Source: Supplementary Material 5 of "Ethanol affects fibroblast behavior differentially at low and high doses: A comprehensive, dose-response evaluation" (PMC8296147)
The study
The authors expose cultured NIH 3T3 mouse embryonic fibroblasts to ethanol at concentrations from 0.005 to 10% (v/v) and measure cell activity, mitochondria, cytoskeleton, stiffness and live behaviour.

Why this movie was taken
It is one of a set of four time-lapse movies (untreated control, 0.01, 1 and 3% ethanol) made to follow the cells in real time once ethanol is present. This one is the 0.01% (v/v) treatment, the lowest dose filmed. Cells were grown in a 24-well plate and ethanol was added before imaging. Single grey panel, differential interference contrast with a 10x objective; there is no stain or fluorescent marker. One image was taken every 15 min; the methods say 22 h in total, while the clock printed at top left runs from 0 h to 23 h. Scale bar 100 µm, at bottom right.

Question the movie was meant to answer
How do the fibroblasts look and behave over about a day in this concentration of ethanol, and does their shape change?

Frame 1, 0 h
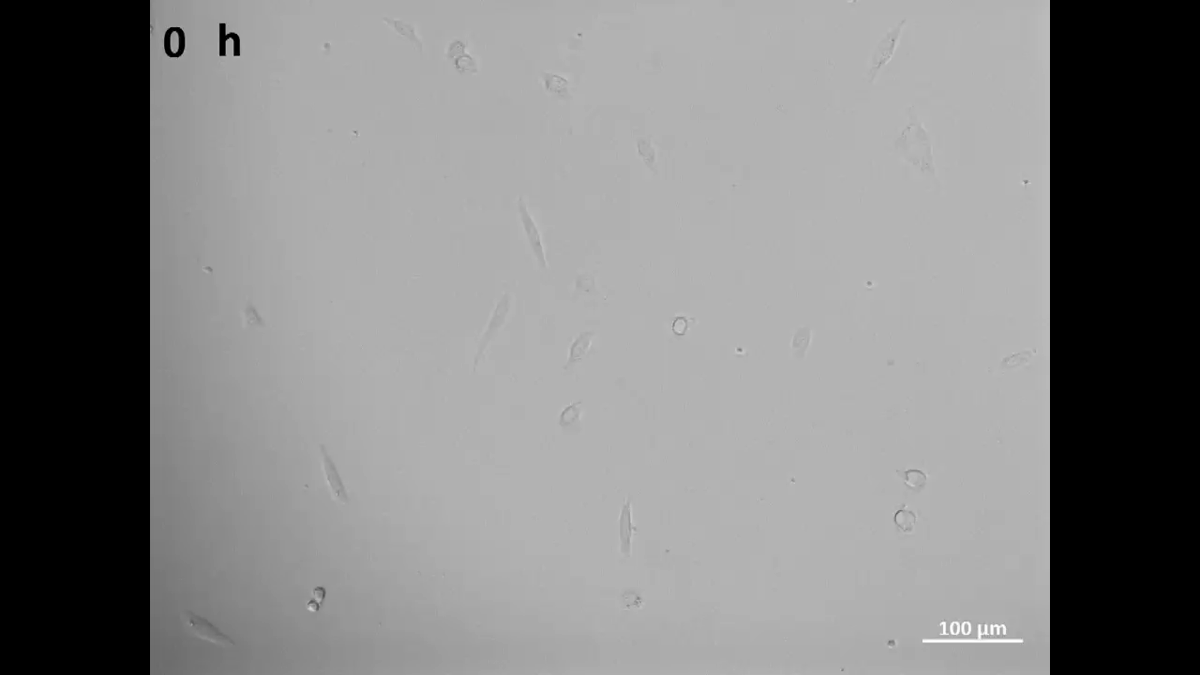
These are NIH 3T3 mouse fibroblasts, adherent cells that hold the plastic through integrin-based adhesions. Actin polymerisation pushes out their leading lamella, while actomyosin stress fibres pull the body forward and retract the tail; microtubules help keep the cell elongated. In healthy cultures they crawl, divide roughly once a day and round up briefly for each mitosis, stopping when crowded. Ethanol crosses membranes freely and at high doses can disturb lipids, mitochondria and the cytoskeleton, but 0.01% is only about 1.7 mM, so the test is whether shape, movement and division carry on as normal.

At the start the culture is very sparse, about two dozen cells with only a touching pair or two, so crowding should not limit spreading or migration. Most are attached: several are slender spindles about 60–80 µm long, one is broad and flat, and others are short ovals with small tapered ends, probably still spreading or partly retracted. A few are round, including two near neighbours and a tight pair of small, high-contrast spheres. That pair could be new daughters, loosely attached cells or dying ones; one frame cannot decide. Since ethanol had only just been added, this mixture more likely reflects attachment and cell-cycle state than a drug response.

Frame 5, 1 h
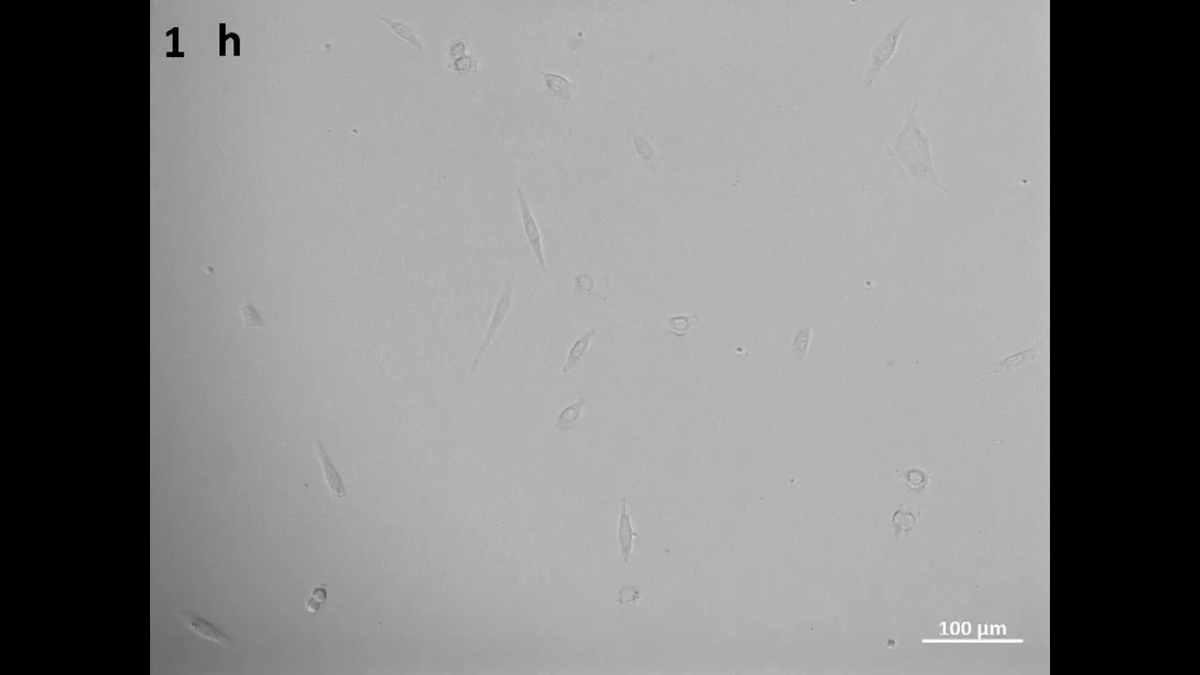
The rounded fibroblasts are starting to spread, so adhesion and actin-driven protrusion are working in the first hour of ethanol. The isolated round cell near the centre keeps its smooth outline at first, then puts out tapered processes on two opposite sides. Probably Rac- and Arp2/3-driven actin pushes the membrane out while new integrin contacts hold it. The two round neighbours behave differently. The upper one loses its smooth edge and grows short projections, whereas the lower one changes within about 15 min from a single sphere to two rounded halves with a cleft between them. That speed and symmetry fit the end of mitosis, when an actomyosin ring pinches the cell in two, although pressure-driven blebs could also make lobes.

The broad cell draws out longer points at its ends, and several spindles lengthen slightly but hardly travel, so the cells are mainly extending rather than migrating. The tight pair of spheres stays compact, which makes quickly respreading daughters less likely but does not show death. One probable division this early means that at least this cell finished mitosis in ethanol; without the control, any effect on rate cannot be judged.

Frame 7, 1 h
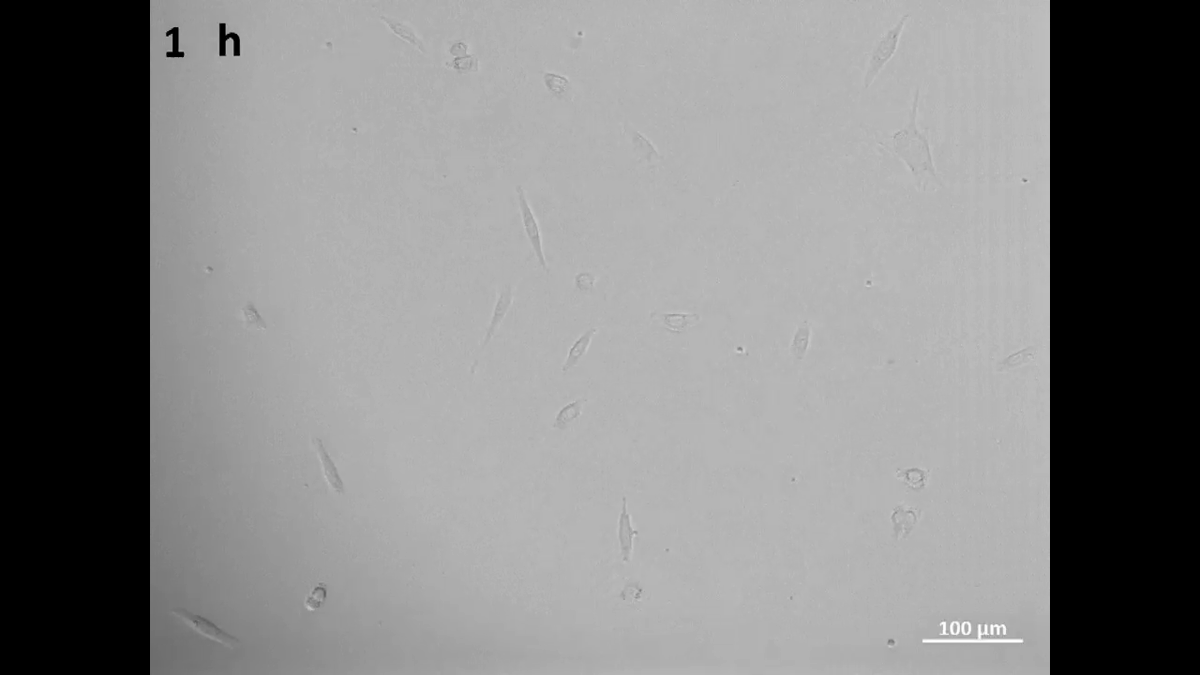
The fibroblasts are turning attachment into polarity, choosing a long axis rather than spreading evenly. The central cell that recently put out its first processes now extends the shorter one, giving two roughly opposite arms around a still-thick body. Such arms probably form where actin protrusion and new adhesions persist, with microtubules stabilising them while cortical tension holds the sides in. A small oval cell above it flattens and lengthens, and the spindle in the lower left corner also stretches.

The broad cell shows protrusion and narrowing together: one arm becomes long and thin as the membrane at its base draws in, while the opposite tail keeps its place and small projections appear along the edges. This suggests actomyosin pulling against adhesions at the arm's tip, though the cell body has barely moved.

The cleft lower-right cell keeps its two halves and grows short points from its base, which fits two new daughters starting to respread better than blebs, since blebs normally retract within minutes. The compact pair no longer separates clearly into two spheres, but neither spreads. No further division is visible, and nothing here points to general cytoskeletal collapse.

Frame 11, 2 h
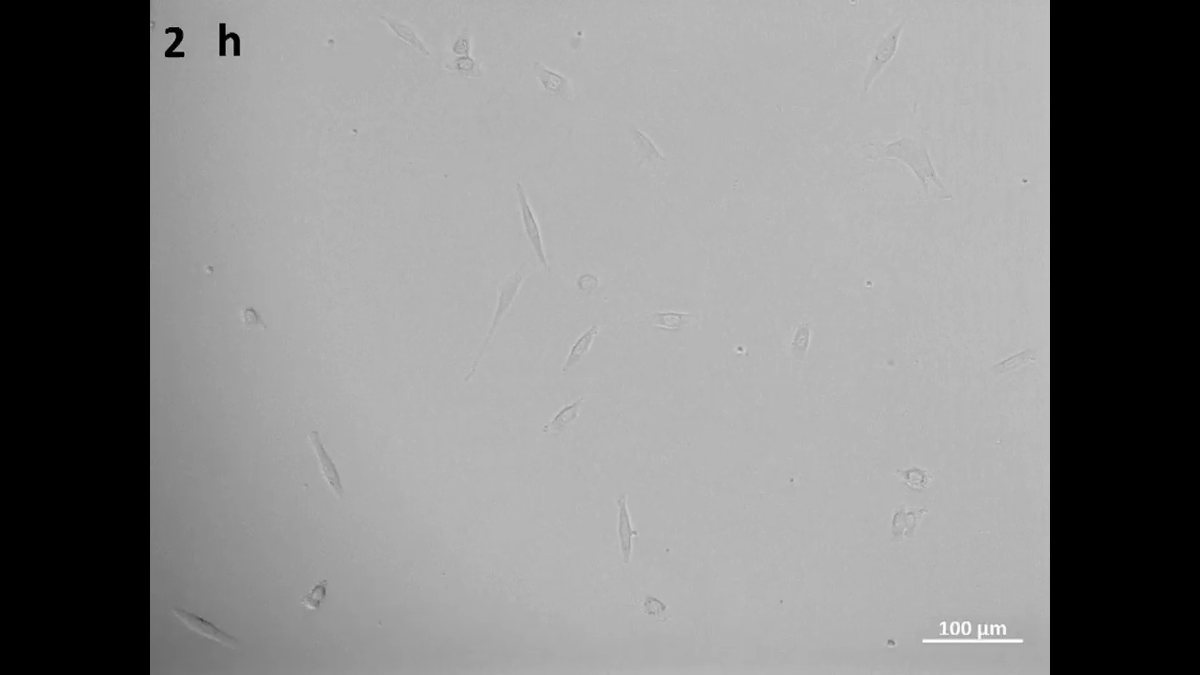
The broad fibroblast is changing its polarity: its long thin arm draws in over about 30 min and parts from the body, leaving a short strand on the plastic, while a broad lamella spreads from another side and the cell becomes a fan with a tail. The strand left in place suggests that the adhesions at the tip held while actomyosin pulled the body away and the membrane between them gave out. Rac-driven actin probably supports the new front.

The faint spindle near the centre instead lengthens at both ends, to roughly 130 µm, and its broader upper end approaches a neighbour's tip. Its body moves little, so protrusion still exceeds net migration. Several oval cells also taper, though one at the left becomes more compact.

The compact high-contrast cell or pair at lower left now puts out short projections, which weakens the earlier suspicion of death. The small cell below the vertical spindle shifts about 25 µm, much of it in one step, probably through weak adhesion or sudden detachment rather than steady crawling. The cleft lower-right cell now reads as two elongating bodies side by side, most likely daughters respreading after the early division. No new division begins, and the cytoskeleton is still remodelling actively.

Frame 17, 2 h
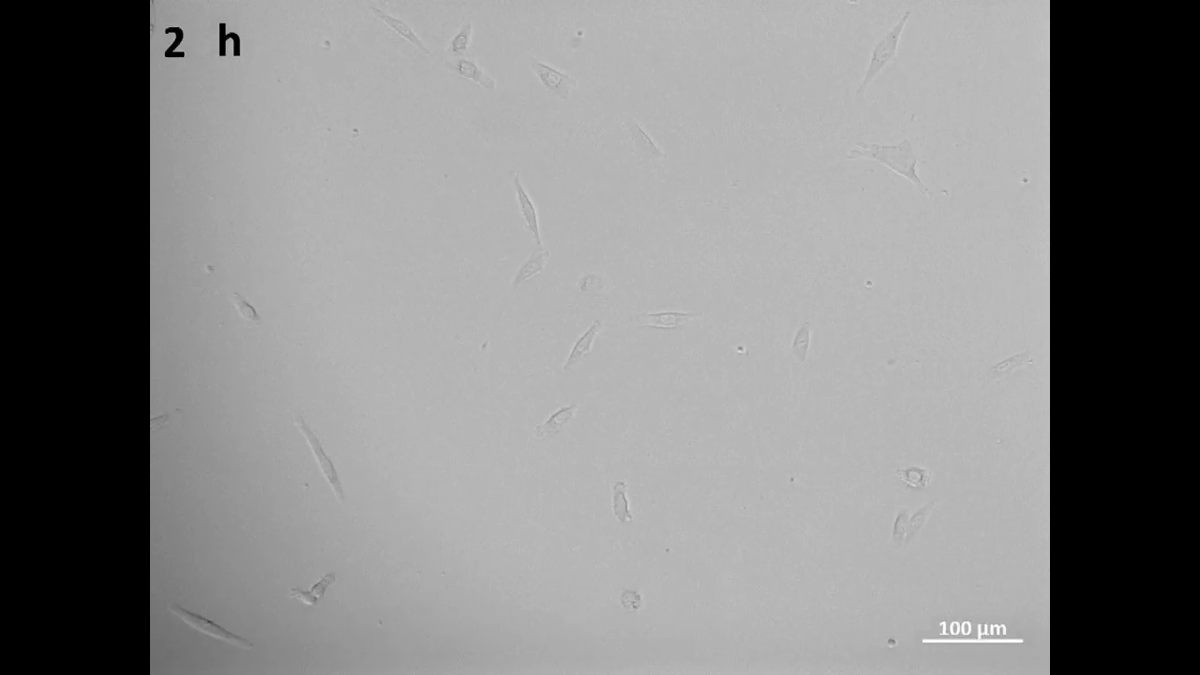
The long faint fibroblast near the centre converts its stretched shape into net movement. Its trailing process thins and pulls in while the front holds near a neighbour's tip, shortening the cell from about 130 to 45 µm and leaving a small speck along the tail's path. Probably actomyosin contraction broke the rear adhesions, leaving a membrane remnant behind. The vertical spindle lower down also snaps its lower end upward late in the interval.

The two lower-right daughters lengthen into slim cells lying side by side, so respreading after division goes straight into polarisation. The touching pair near the top is also opening out: one member draws up into a point and the other stretches into a low spindle.

Elsewhere polarisation continues: the small cell at the left lengthens, the formerly round central cell draws its two arms further apart, and the compact lower-left cell or pair becomes forked. The oval right of centre barely changes. Only the small rough-edged round cell near the bottom shifts without spreading, so it may be weakly attached or unhealthy.

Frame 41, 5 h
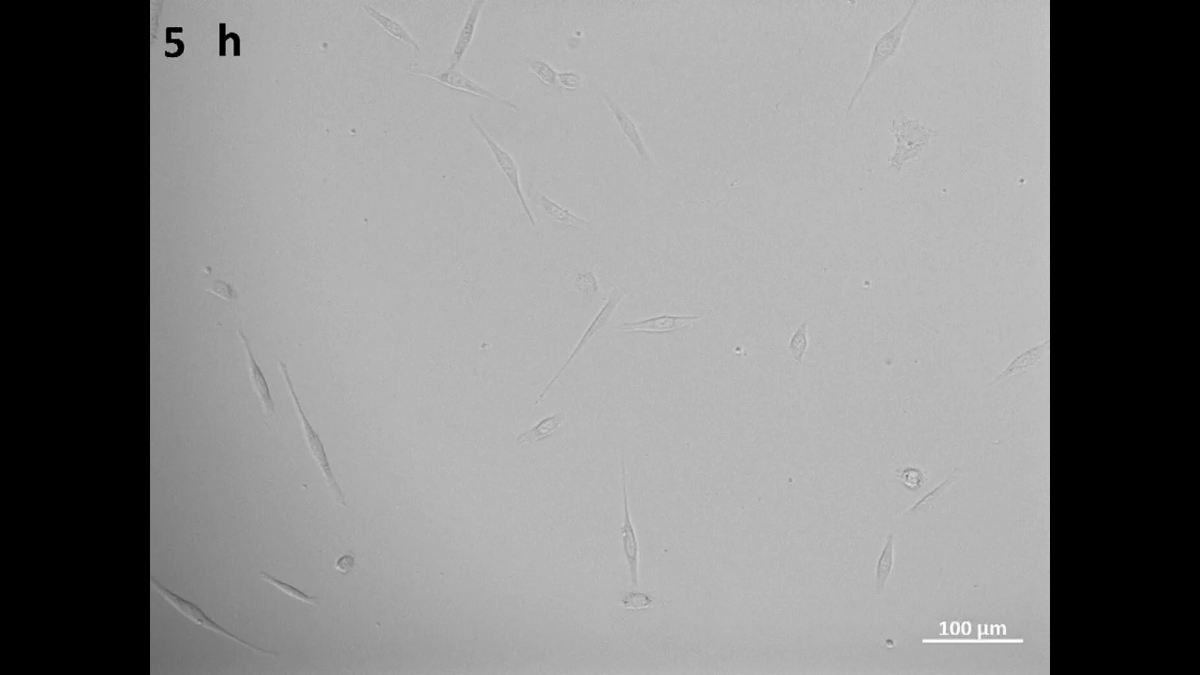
The fibroblasts are now combining crawling with probable division. The fan-shaped cell rounds up completely, stays rounded for roughly an hour, then becomes lobed and respreads as a flat, ragged patch. Rounding fits mitosis, in which adhesions loosen and cortical tension rises, and the lobes fit blebbing at mitotic exit. Two daughters cannot be separated here, so failed cytokinesis or a non-mitotic contraction remains possible. A spindle near the top also becomes two abutting bodies, probably a division.

The compact lower-left object resolves into two cells: one respreads as a spindle while the other rounds up, so my suspicion of death was wrong for at least one. The two slim lower-right cells also crawl apart, confirming they were separate.

At the left, an incoming spindle collapses to a ball and re-extends on a new axis, beside a neighbour that shortens to about 60 µm and then stretches to about 155 µm. Such reversible rounding suggests actomyosin contraction and readhesion. Cell shape is dynamic, with no general loss of attachment.

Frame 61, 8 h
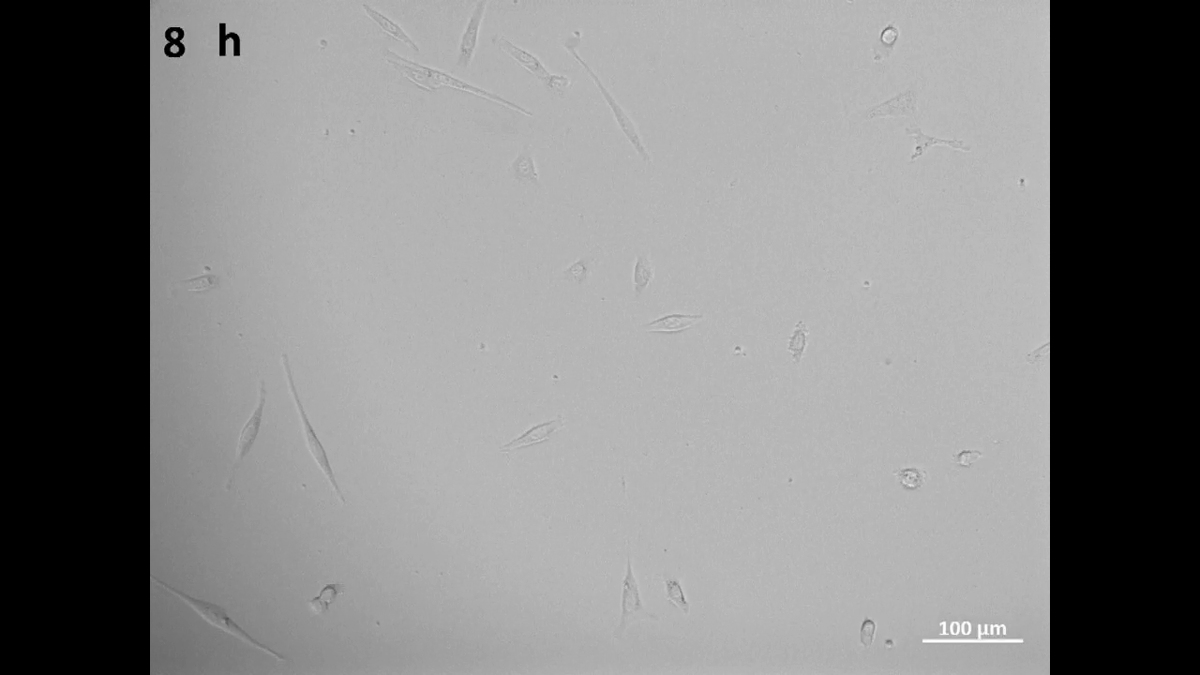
The upper-right ragged patch resolves into two separate cells that crawl apart. I would correct my earlier doubt about failed cytokinesis: the rounding was probably mitosis that produced two daughters, now respreading and polarising.

Other fibroblasts contract without visibly dividing. The slanted central spindle rounds up, shifts toward its right-hand neighbour and re-emerges as one short spindle within about an hour, suggesting actomyosin contraction and readhesion. The left spindle collapses, grows three arms, then loses one and becomes bipolar on a new axis; probably competing protrusions lose out to the best-anchored pair. Its neighbour withdraws its upper process, leaving a detached-looking strand, then regrows it along much the same line. The bottom vertical spindle moves downward, leaving a long thin trace, probably a retraction fibre.

Both lower-right slim cells and the upper-right spindle have also become compact; mitotic entry, contraction and stress all remain possible. Repeated recovery elsewhere argues against general cytoskeletal failure, but the control is needed to judge an ethanol effect.

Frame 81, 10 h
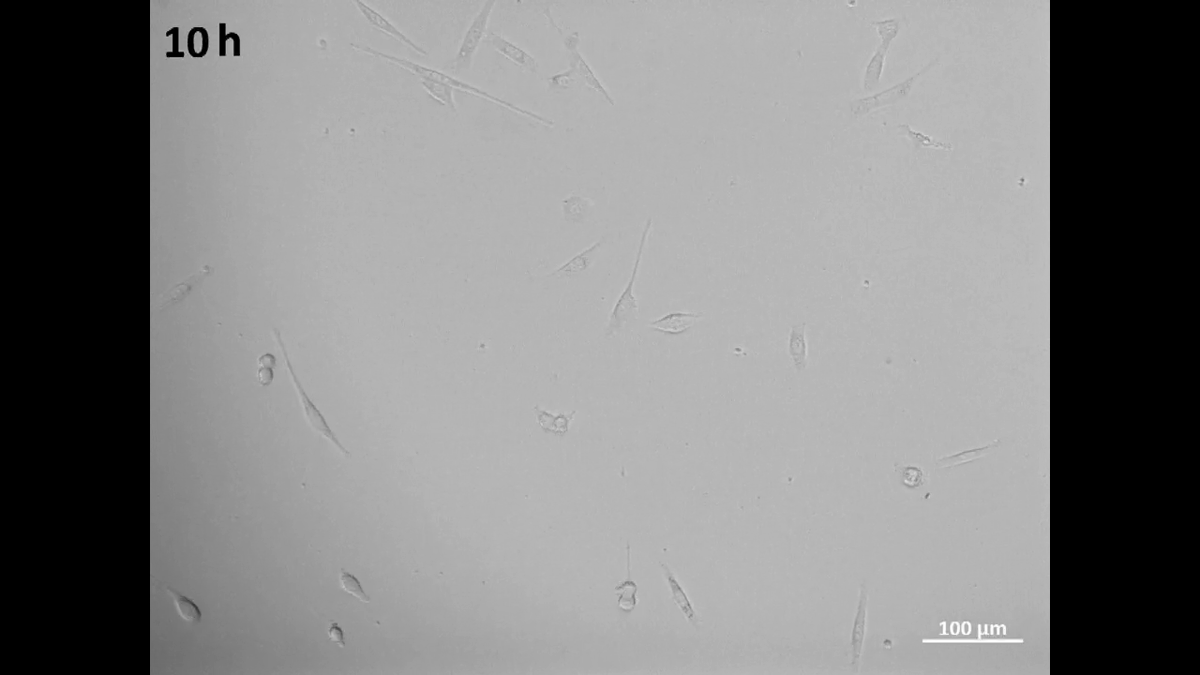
Several fibroblasts are completing division, the clearest sign so far that the cell cycle continues in this dose. At the left, the shorter spindle pulls in both ends, becomes a smooth sphere, then splits into two equal spheres about an hour later. The slanted cell below the centre does the same earlier, and its daughters have begun putting out short projections. This order fits mitotic rounding, as adhesions loosen and cortical tension rises, followed by actomyosin-ring cytokinesis and readhesion. The compact upper-right spindle also becomes two bodies that lengthen while still touching, so its compaction was probably mitotic entry.

Both compact lower-right cells re-extend into single spindles, so their collapse was contraction and readhesion rather than mitosis or lasting stress. Beside one of them, the upper of the two cells that were round at the start is still round and rough-edged after about ten hours, far longer than a mitosis, so poor adhesion, arrest or stress is possible. The bottom vertical spindle collapses abruptly into a two-lobed body beneath a thin retraction fibre, and the corner spindle shortens to a teardrop; contraction or mitosis could explain either. Meanwhile one central cell stretches to over 100 µm, so polarisation also persists.

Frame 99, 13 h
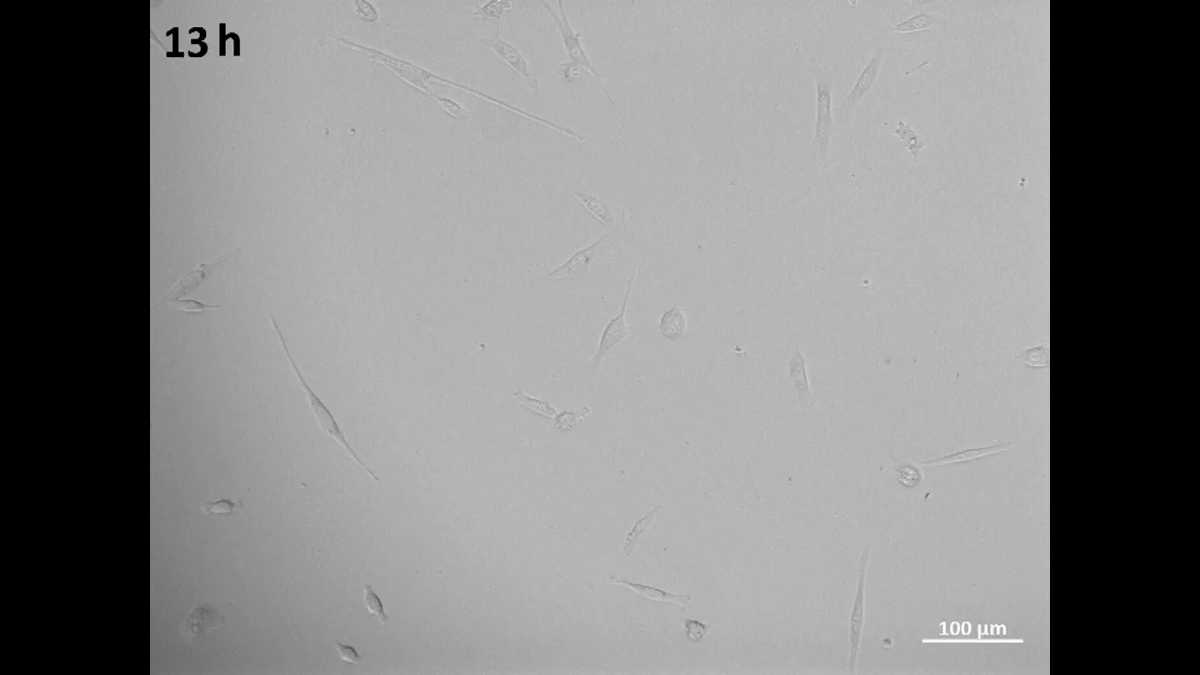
The fibroblasts are completing division and dispersing, though a few cells are doing less well. The left daughters respread while still touching, separate, then alternate between short spindles and compact bodies as they crawl roughly 100 and 140 µm in opposite directions. Repeated protrusion, contraction and readhesion probably drive this. The two-lobed bottom cell resolves into two spindles, so its collapse was probably mitotic rounding. Near the top, a cell pressed against the very long spindle rounds into a sphere, splits within about half an hour, and one probable daughter crawls free while the other stays along the spindle. At upper right, the touching cells crawl apart, and one daughter below the centre lengthens while its sister stays compact.

The cell right of centre becomes a smooth sphere but only roughens later, with no visible split; delayed mitosis or contraction could explain this. The corner teardrop becomes a smooth sphere, blebs and flattens into a faint, notched patch, which fits mitotic exit and respreading, though two daughters cannot yet be told apart. The beaded upper-right cell loses its long processes and becomes a granular cluster, yet still sends out short projections, so stress is as likely as early death. The lower-right round cell still has not respread. These isolated cases cannot be attributed to ethanol without the control.

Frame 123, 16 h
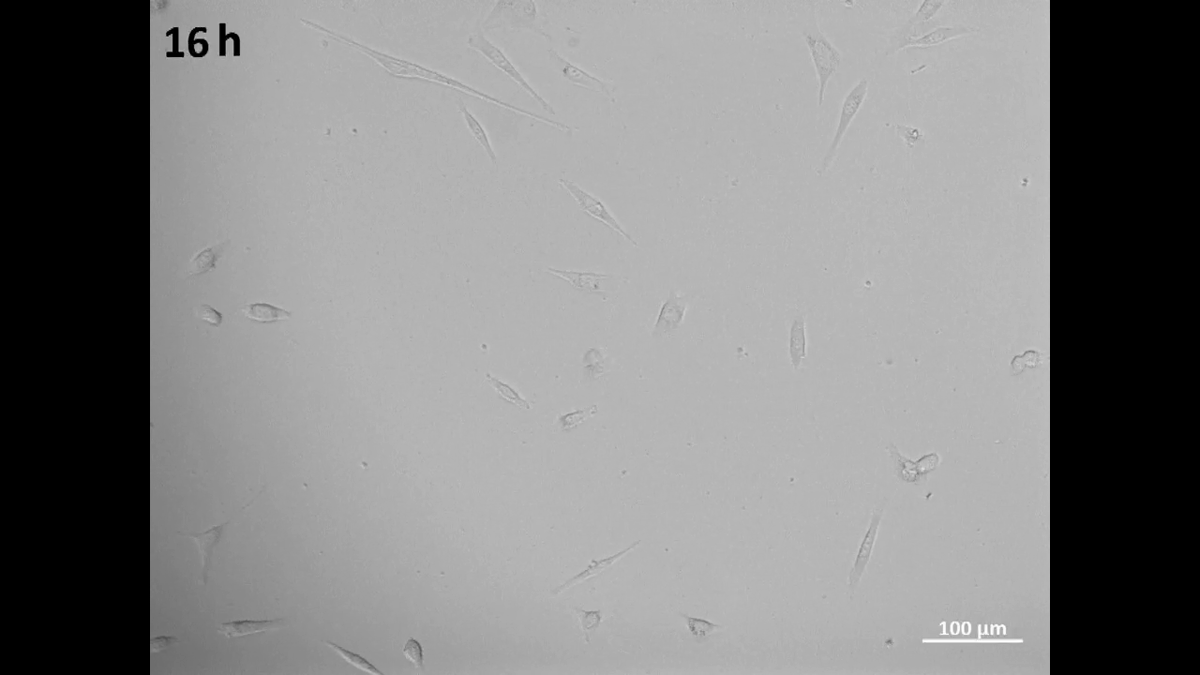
The fibroblasts keep switching between tension and spreading, and more rounded cells prove to be probable divisions. The left spindle, nearly 200 µm long, collapses to a lobed ball near its upper end within about 15 min, then re-forms as a short spindle on a new axis. Probably actomyosin pulled the lower adhesions loose, dragging the body toward the better-anchored end.

The faint corner patch draws out into two bodies lying end to end, which part late in the interval, so its earlier rounding and blebbing were probably mitosis followed by slow respreading, and I would drop loss of integrity. A central spindle likewise rounds, shows two high-contrast bodies about 15 min later, and ends as a flat two-part patch, probably two daughters starting to respread. The right-edge cell rounds and forms two lobes, probably dividing too. The cell right of centre flattens as one body, favouring contraction or an unfinished mitosis over division.

The long-rounded lower-right cell puts out a process, so it can still adhere and protrude, while the spindle beside it rounds abruptly for about two hours and then becomes oval. The granular cluster stays small but keeps changing its outline, so death remains unproven.

